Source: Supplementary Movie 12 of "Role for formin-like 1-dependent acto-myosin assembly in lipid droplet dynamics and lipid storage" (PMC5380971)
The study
The authors work mainly in human osteosarcoma U2OS cells and ask whether actin, non-muscle myosin IIa and the actin regulator formin-like 1 (FMNL1) have a role in the behaviour of lipid droplets (LDs), the organelles that store triacylglycerol.

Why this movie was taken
To follow FMNL1, actin filaments and LDs together in a living cell. Cells were transfected with GFP-FMNL1 and BFP-Lifeact (labels actin filaments), fed 200 µM oleic acid overnight, and LDs were stained with LipidTOX deep red. Live Airyscan imaging, in an area below the nucleus with prominent ventral stress fibres. Four panels, left to right: LDs alone (greyscale); LDs with GFP-FMNL1; LDs with BFP-Lifeact; merge (LDs red, GFP-FMNL1 green, BFP-Lifeact grey). The Lifeact colour in the third panel is not stated. Arrowheads mark LDs of interest; arrows mark a site to watch. One image every 925 ms; printed clock 0 to 2.8 s, so about four time points, each held for many file frames. Scale bar 0.5 µm.

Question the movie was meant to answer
How do neighbouring LDs behave over these few seconds, and where and when are FMNL1 and actin signals seen relative to them?

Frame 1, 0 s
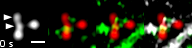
This U2OS cell, fed oleic acid overnight, has stored the surplus fatty acid as triacylglycerol in lipid droplets (LDs): neutral-lipid cores, each wrapped in a phospholipid monolayer with proteins. LDs can touch, exchange lipid, fuse or part. FMNL formins polymerise and bundle actin filaments, and FMNL1 appears to sever them too (PMC4432619); myosin IIa can pull on filaments, so local actin could push, pull or tether these small organelles. The movie asks whether FMNL1 and actin appear where LDs meet, and whether their arrival precedes a change in contact.

At 0 s three LDs form a chain, the two arrowed ones and a brighter end LD. LipidTOX dips by only about a fifth at the waist between the arrowed LDs and hardly at all between the middle and end LDs. A fourth LD lies apart, tapering faintly toward the middle one. At 0.3–0.4 µm, these LDs are only about twice the 0.19 µm measured laterally on one Airyscan system (PMC12884446), so tight contact cannot be told from a shared lipid core. FMNL1 is already concentrated where the middle and end LDs meet, with smaller patches beside the chain. Lifeact overlaps it over the middle LD but fades toward the end LD; its brightest thin streak runs along the other arrowed LD and beside the waist. A dense actin patch flanks the chain and a probable stress fibre passes nearby. One frame cannot say whether this actin is newly assembled or holding, joining or separating the LDs.

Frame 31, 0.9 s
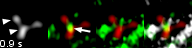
Within one sampling interval the LD cluster has rearranged, and FMNL1 has brightened and moved to its new hub. The middle LD has shifted roughly 0.2 µm toward the fourth LD while the stress fibre stays put, and a faint LipidTOX bridge now joins them. The middle and end LDs read as one body about 0.5 µm long, while the first arrowed LD angles away. The waist to it has thinned sharply: its LipidTOX falls from nearly four fifths to just over a third of that LD's brightness. The FMNL1 focus keeps about the same area but shifts some 0.15 µm and now reaches into this neck, where none was detected at 0 s. FMNL1 also brightens next to the dense actin patch.

Actin does not simply rise with it: the Lifeact streak along the chain has weakened, leaving patches between the diverging LDs and an extension from the dense flanking patch to the neck. FMNL1 may be remodelling filaments that pull on or tether the LDs, and severing could weaken the streak, but filaments may merely have moved and thermal jostling could also carry LDs this far in a second. The LipidTOX bridge could be stretched lipid or blur between close LDs. All the LDs dim together, the fourth by more than half, which probably reflects focus, so neither fusion nor fission is established.

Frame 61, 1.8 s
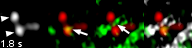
Actin now spans the waist between the two arrowed LDs, one sampling interval after FMNL1 reached it. Lifeact extends from the dense flanking patch across this neck into a looped, branched-looking structure on its far side, where 0.9 s showed only separate patches; within about 0.1 µm of the neck it is roughly half as strong again as before. Meanwhile the FMNL1 focus has fallen to about half, is no longer detected at the neck and sits over the lower LD. That order fits a formin promoting local filament assembly and then leaving, but existing filaments could also have swung or slid into place, since a streak already lay beside this waist at 0 s.

The arrowed LDs have become rounder while their centres stay about 0.5 µm apart, and dim LipidTOX still links them: the waist is better defined, not cut. Rounding is what surface tension does once stretching eases. The lower body has shortened from about 0.5 to 0.4 µm, while the fourth LD, still faintly bridged to it, has gained a dim lobe on the side facing the hub. The lower body may have relaxed, its middle and end LDs may have fused or overlapped, or the middle LD may have moved over to join the fourth. The brightening of the arrowed LDs probably reflects focus, since LDs cannot store that much lipid in a second.

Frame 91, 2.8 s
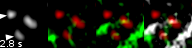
The LDs have now come apart. Between 1.8 and 2.8 s the LipidTOX link between the arrowed LDs disappears, their centres move from about 0.5 to 0.8 µm apart, and the lower LD loses its bridge to the fourth, leaving three separate bodies. The parting follows FMNL1 concentration at the hub (0.9 s) and actin spanning the waist (1.8 s), an order that fits local filaments helping to part the LDs, perhaps by pushing or with myosin IIa pulling, though myosin is not labelled here. The waist had already thinned by 0.9 s, however, so the last step completes a separation that began before actin spanned it.

Actin remains in the new gap as a thinner, fainter strand from the flanking patch to the fourth LD, with spots on that LD and the lower one. FMNL1 no longer forms a focus but a weak strand between those two LDs, as if following them; its brightest signal now lies next to the dense actin patch.

Whether one lipid core was cut or touching LDs simply let go remains unresolved. Both arrowed LDs are dimmer, the lower one by more than half, while the fourth body is about 2.5 times brighter and nearly 0.6 µm long. Lipid may have been repartitioned, but a focus change, swapped identities or a second LD hidden in that long body could explain this too.

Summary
This oleate-fed U2OS cell stores fat in small LDs whose contacts can be loaded by local actin. At 0 s, three LDs form a continuous chain and a fourth lies apart. FMNL1 sits at the lower junction, and an actin streak lies over the middle LD and beside the waist between the arrowed LDs. By 0.9 s the cluster has become a Y shape, with LipidTOX bridging to the fourth LD. The waist has thinned and a brighter FMNL1 focus reaches into it, while Lifeact along the chain has weakened. By 1.8 s actin spans the narrow waist, from the dense flanking patch to a looped structure beyond, and FMNL1 has halved and withdrawn over the lower LD. By 2.8 s the LipidTOX links are gone and the arrowed LDs have moved from about 0.5 to 0.8 µm apart, with remnants of actin and FMNL1 between and on the separate bodies. A formin could elongate, bundle or sever filaments at such a site, and filament growth or myosin IIa tension could then part the LDs. That mechanism is inferred; the movie shows only the sequence.

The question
The movie answers partly. Neighbouring LDs stay linked while rearranging (0–1.8 s), then dissociate by 2.8 s. FMNL1 is most concentrated at the hub at 0.9 s, actin crosses the waist at 1.8 s, and separation follows, so place and order fit FMNL1-supported actin acting in dissociation. The order is not strict: actin already lay beside this waist at 0 s, and the waist thinned by 0.9 s, as FMNL1 arrived and before actin spanned it. The parted state is seen at one time point only. In the study's sister recordings of FMNL1-expressing cells (Supplementary Movies 10 and 11), LDs that come apart touch again within one to a few seconds, so lasting separation is not shown. One event in four time points, without FMNL1 loss or actin inhibition, cannot show cause. Resolution and focus also leave open whether a shared lipid core was cut or touching LDs let go, and overexpressed FMNL1 or Lifeact could alter actin behaviour.

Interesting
Two of the separated LDs are elongated at 2.8 s, although surface tension should quickly round a free droplet. They may still be under load, or be unresolved pairs or blurred by motion. The shape is clear, its cause uncertain; faster super-resolution imaging with and without blebbistatin would test load.

Four LDs become three apparent bodies, while the fourth brightens about 2.5-fold and both arrowed LDs dim. Fusion or lipid transfer could accompany parting, but the long fourth body may simply hold two LDs, and total LipidTOX nearly doubles between consecutive frames in Supplementary Movie 10, so focus is a strong alternative. My confidence in transfer is low; fast volumetric imaging with photoactivatable lipid would track the cores.

The dense actin patch persists beside the cluster and extends toward it at 0.9–1.8 s, FMNL1 brightens next to it from 0.9 s, and Lifeact spots sit on two LDs after parting. The patch could anchor filaments that attach to LDs. I am moderately sure of the association, less of attachment; imaging labelled myosin IIa and Arp2/3, laser-ablating the patch, and depleting FMNL1 would test whether it exerts force.

